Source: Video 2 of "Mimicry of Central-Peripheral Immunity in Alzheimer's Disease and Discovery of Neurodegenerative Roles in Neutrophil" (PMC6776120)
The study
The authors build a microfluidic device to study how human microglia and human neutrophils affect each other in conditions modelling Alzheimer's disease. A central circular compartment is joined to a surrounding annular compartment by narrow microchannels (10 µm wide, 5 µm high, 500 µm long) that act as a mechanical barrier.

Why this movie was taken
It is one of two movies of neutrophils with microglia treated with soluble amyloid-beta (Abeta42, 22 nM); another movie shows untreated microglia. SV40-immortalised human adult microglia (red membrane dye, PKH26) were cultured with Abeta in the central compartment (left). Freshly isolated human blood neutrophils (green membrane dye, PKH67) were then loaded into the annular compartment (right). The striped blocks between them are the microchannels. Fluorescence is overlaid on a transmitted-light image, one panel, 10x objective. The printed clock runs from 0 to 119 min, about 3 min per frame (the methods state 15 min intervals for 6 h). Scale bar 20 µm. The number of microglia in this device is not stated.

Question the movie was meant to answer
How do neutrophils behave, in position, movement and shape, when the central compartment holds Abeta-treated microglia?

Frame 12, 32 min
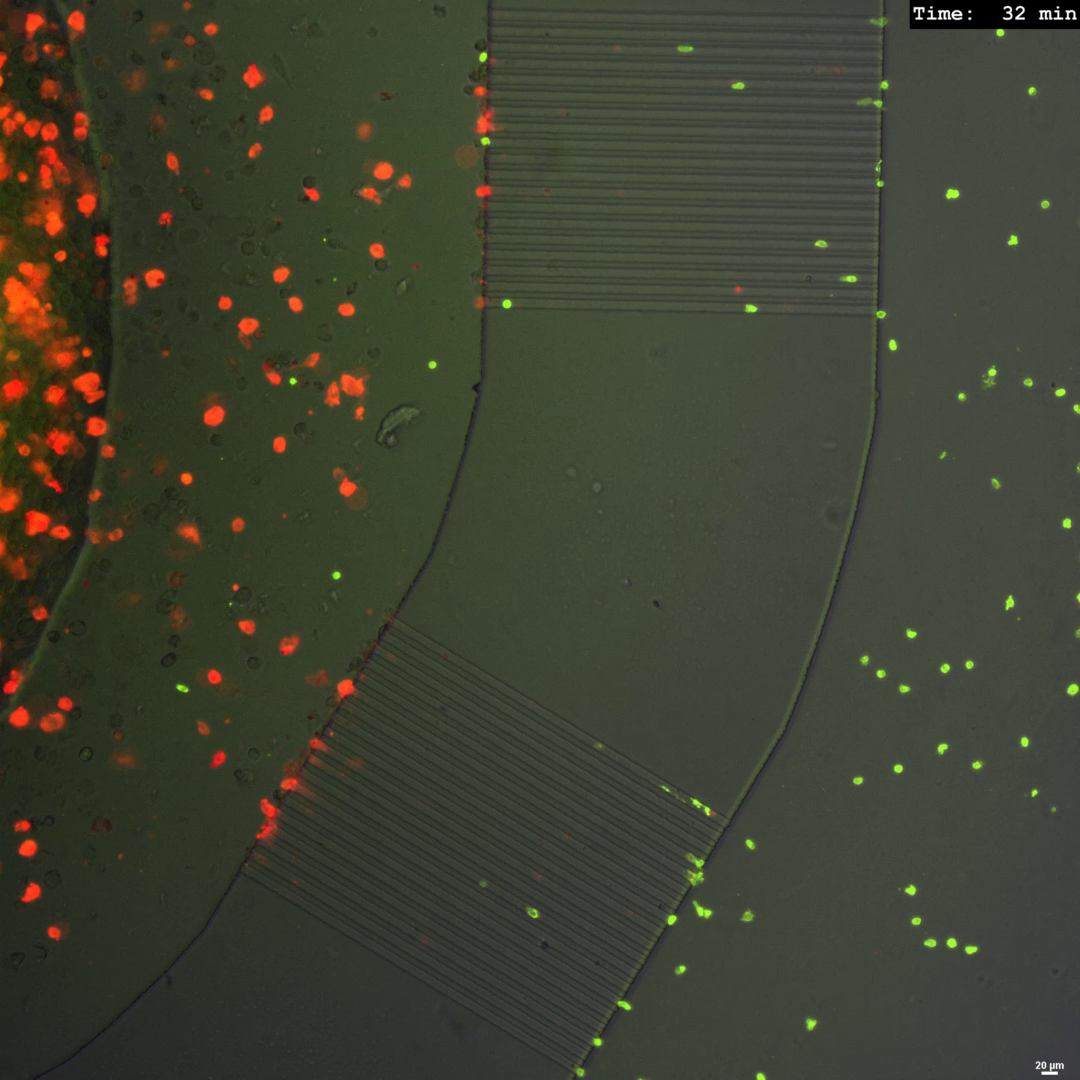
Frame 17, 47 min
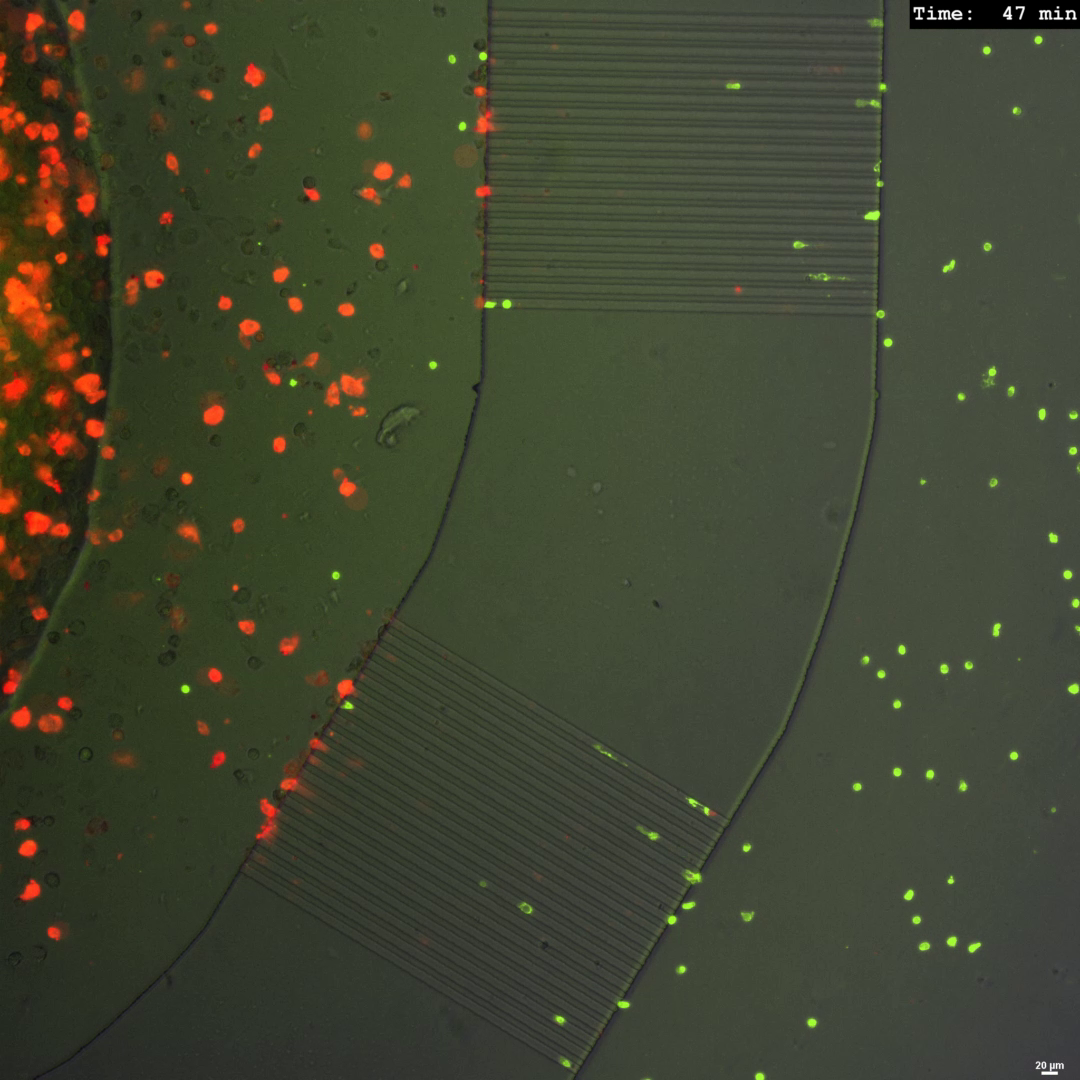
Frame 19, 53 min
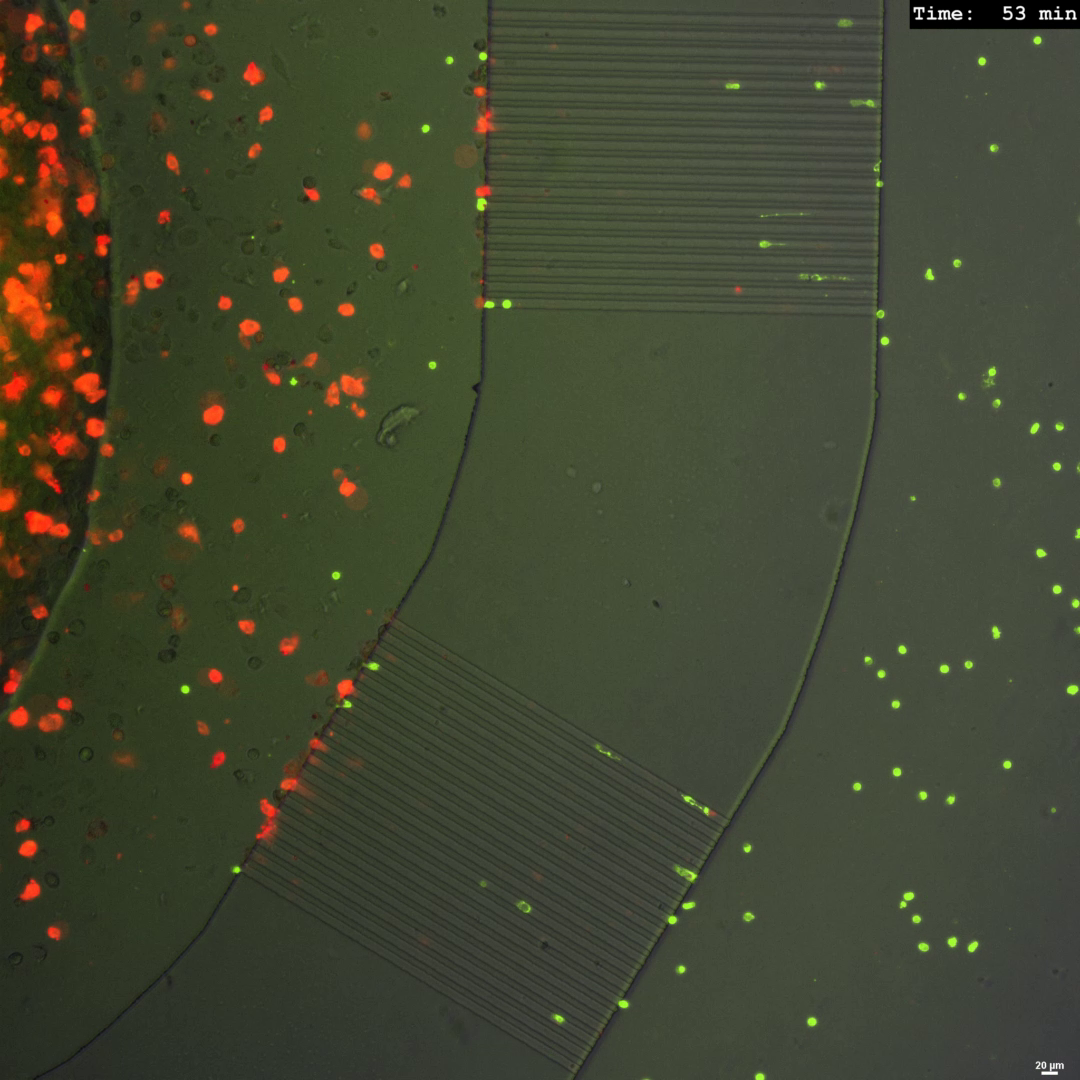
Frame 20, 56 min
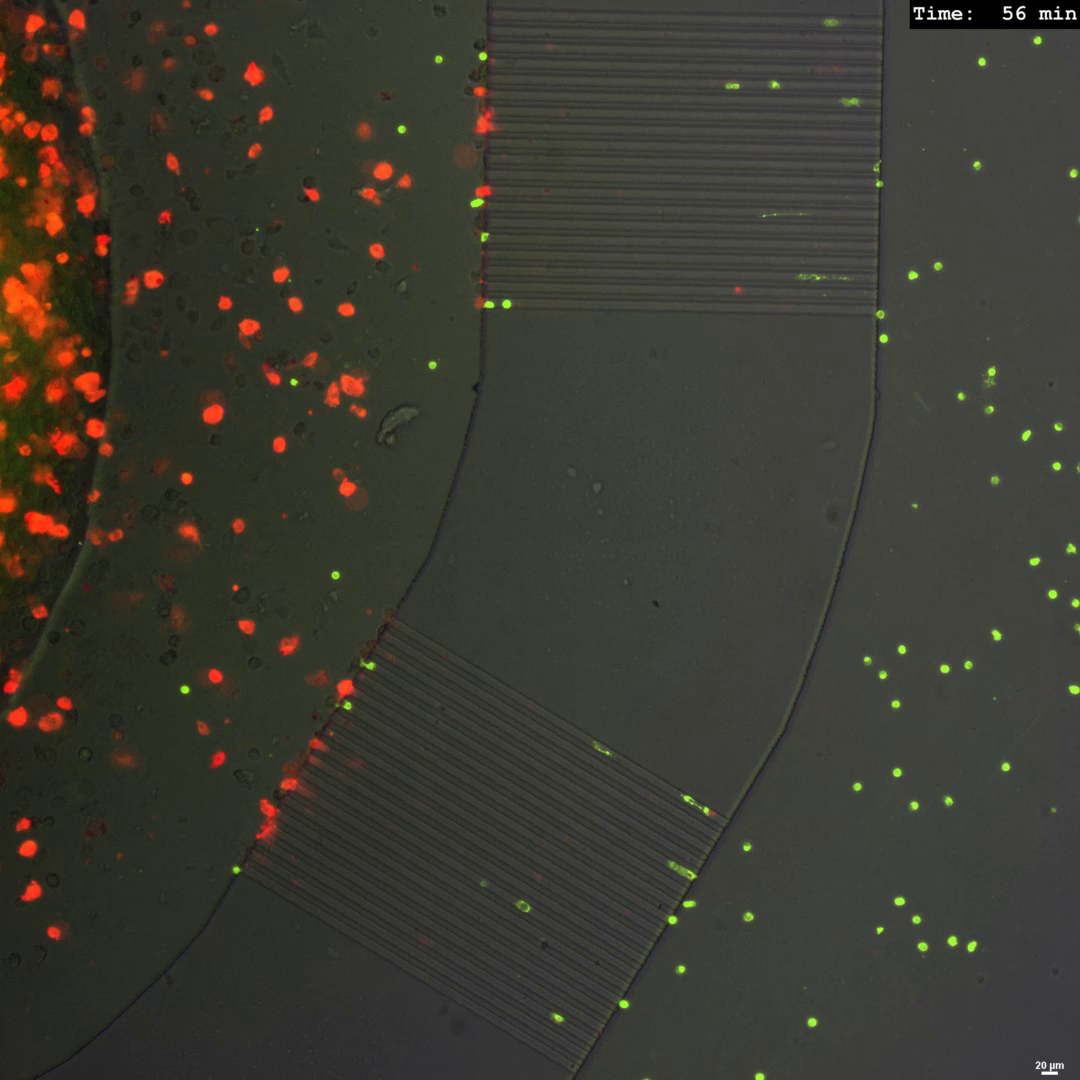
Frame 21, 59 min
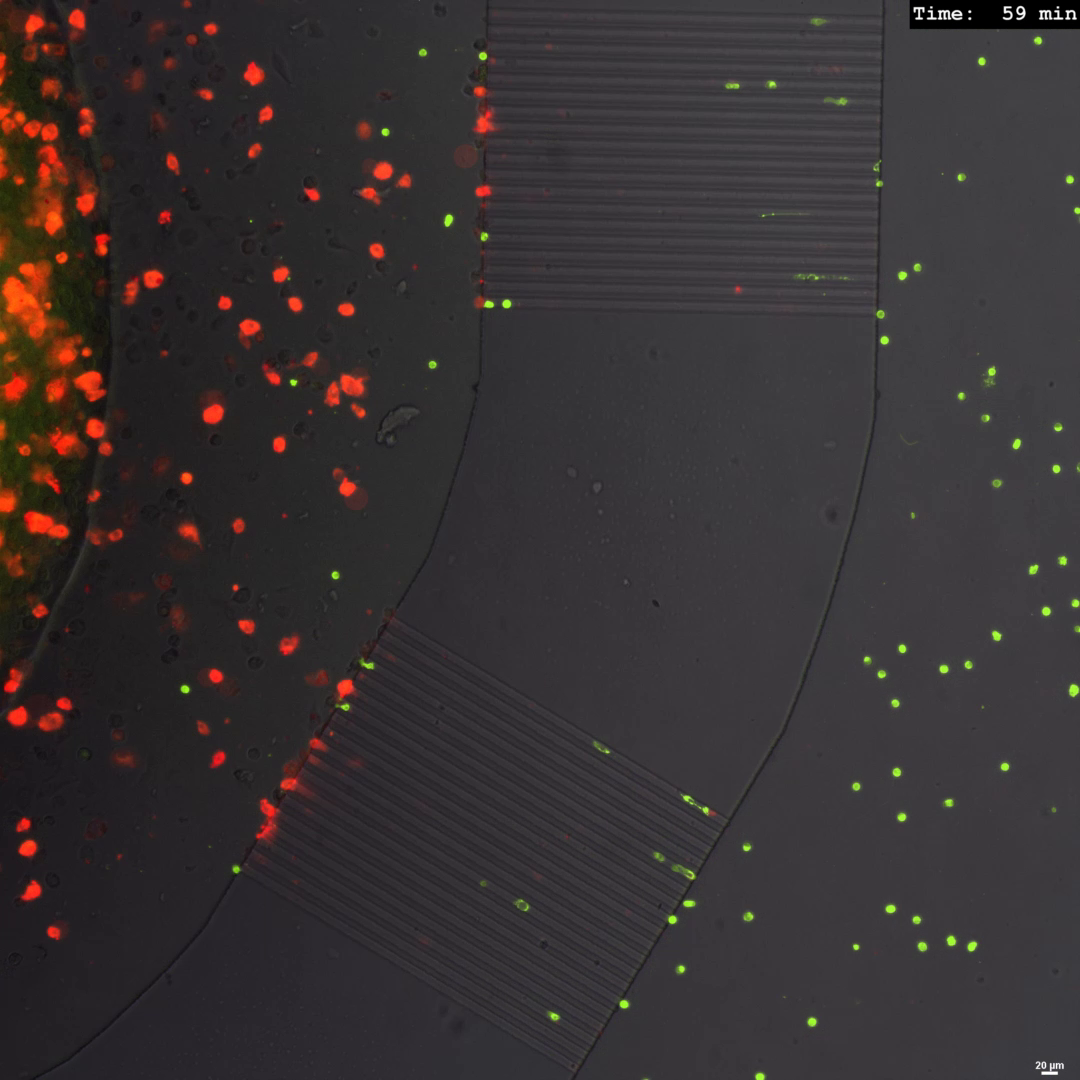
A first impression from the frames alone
Neutrophils in open space round up and stall while confined ones still migrate. Seen: an isolated neutrophil among the microglia is irregular early and round and nearly fixed from about 23 min. Most ring cells become round between about 30 and 47 min. Yet cells inside channels keep elongating and advancing until 59 to 62 min, and one leaves its mouth still polarised. Established: leukocytes can migrate under confinement with little integrin adhesion. Inference: open-surface spreading may fail first, while channel walls preserve motility. A steeper gradient in the channels or pushing by fluid are alternatives.

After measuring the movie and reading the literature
Free neutrophils round up; some channel cells are swept
In this one device, neutrophils in the open ring turned round within about an hour while those in narrow channels stayed long, but about 7 of 16 channel cells moved faster than the paper's crawling speed and loose debris drifted too, so the movie cannot show that channel walls preserved their ability to crawl.

The test that would decide this, beads in the channels at balanced pressure with an adhesion or actin readout, was not done and cannot be done on these movies. What remains is a real difference in shape and a mixed picture of movement.

In the ring, 54% of 39 neutrophils were irregular at 23 min and 10% of 42 at 62 min. Inside the channels 90% of 10 and 92% of 12 were elongated at those times. Only four central cells could be followed from the start; two were irregular and both became round and fixed. Ring rounding repeats in Video 1, from 56% to 6% of 16 cells by 44 min.

Ring movement is mostly shared drift down and to the left. It slows and more cells become fixed, but those still moving late are round and keep the same heading. That is transport, not crawling that has stopped. A single speck, smaller than a cell, drifts the same way.

In the channels, 7 of 16 cells that could be followed between 32 and 62 min exceeded the 18±5 µm/min the authors report, one marginally; some left membrane tethers. One red fragment jumped 125 µm inward while the neutrophil behind it moved 24 µm, and moved again later with no neutrophil in its channel. Between 62 and 65 min all confined cells vanished together, and Video 1 channels also emptied at its 65 min frame. Flow therefore moved at least some cells.

Several results go against flow as the whole story. Nine of the 16 cells never exceeded crawling speed; six of these hardly moved. At least five other red fragments stayed in place to at least 41 min, and only one moved. One round cell sat in a channel all movie, so walls do not force elongation.

Other results go against rescue by the walls. In Video 1 one confined cell rounded and stalled by about 15 min, and four of six open central objects were still elongated at 50 min. Video 3 is too sparse to judge.

The paper reports polarity toward treated microglia and recruitment, but no such time course and no flow control. The nearest paper opened, PMC12140350, already notes that rigid channels set neutrophil shape and that unequal volumes drive convection; integrin-light migration under confinement is also known. What is left is a confounded shape contrast in one device. Slow crawling by a few confined cells is not excluded. The useful message is a caution: some recruitment in this movie may be passive.

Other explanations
1. Walls preserve motility after open-surface adhesion or polarity fails (the reader's idea). For: 11 of 12 confined objects elongated at 62 min against ~10% of 42 in the ring; 9 of 16 channel cells move or sit at speeds compatible with crawling. Against: 6 of those 9 hardly move; in Video 1 one confined cell goes AR 3.2 -> 1.1 and stalls by ~15 min; open central cells there are still elongated at 50 min. Adhesion untested. ~12%.

2. Gradient stronger or longer lived in channels and centre. For: inward motion only; polarised open central cells in Video 1. Against: in the main movie the 2 irregular central cells rounded early though nearest the source; does not move debris. Gradient never imaged. ~13% as main cause.

3. Selection of active cells into channels. For: entrants include irregular cells. Not separable: ring-to-channel histories too short. ~8%.

4. Light, cooling or handling rounding all cells. For: ring rounding in both Abeta movies, area fall 144 -> 107 px in Video 3. Against: Video 3 AR nearly flat; would need walls to spare confined shape. ~5% alone; may contribute.

5. Focus or threshold artefact. Against: round and elongated cells in the same frames. ~2%.

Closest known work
Nearest opened: PMC12140350 (passages): neutrophils in confining microchannels; says leukocytes under confinement can switch to bleb-driven migration, that rigid walls determine cell shape, and that unequal volumes drive convection. Left as new: only a timed open-versus-channel shape contrast, in one device, confounded by flow.

PMC9072638 (opened, passages): review; crawling on open surfaces heavily integrin dependent, cites Lammermann 2008 on integrin-independent squeezing. Same principle; this movie has no adhesion data.

PMC10309577 (abstract only): human neutrophils in narrow channels, speed versus nuclear shape. PMC13685712 (abstract only): kindlin-3-deficient human neutrophils. Neither abstract makes the open-versus-confined timing comparison.

PMC6776120 (source, opened).

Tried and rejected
Registration drift: none before 62 min; black frames 35-38 excluded. Focus or threshold as cause of rounding: rejected. 'Open cells stop moving': rejected as stated, because round ring cells still drift, although more of them are fixed. Automated speck detection in the ring was dominated by the chamber wall, so a single speck was picked by hand. Automatic linking loses the fastest channel cells, so the 16-cell count is a hand reading of positions. Video 3 is too sparse for speeds. Flow field in empty channels: not measurable, too few mobile particles. Ten literature searches were allowed; eight were made and found no timed comparison of this kind; absence is weak evidence.

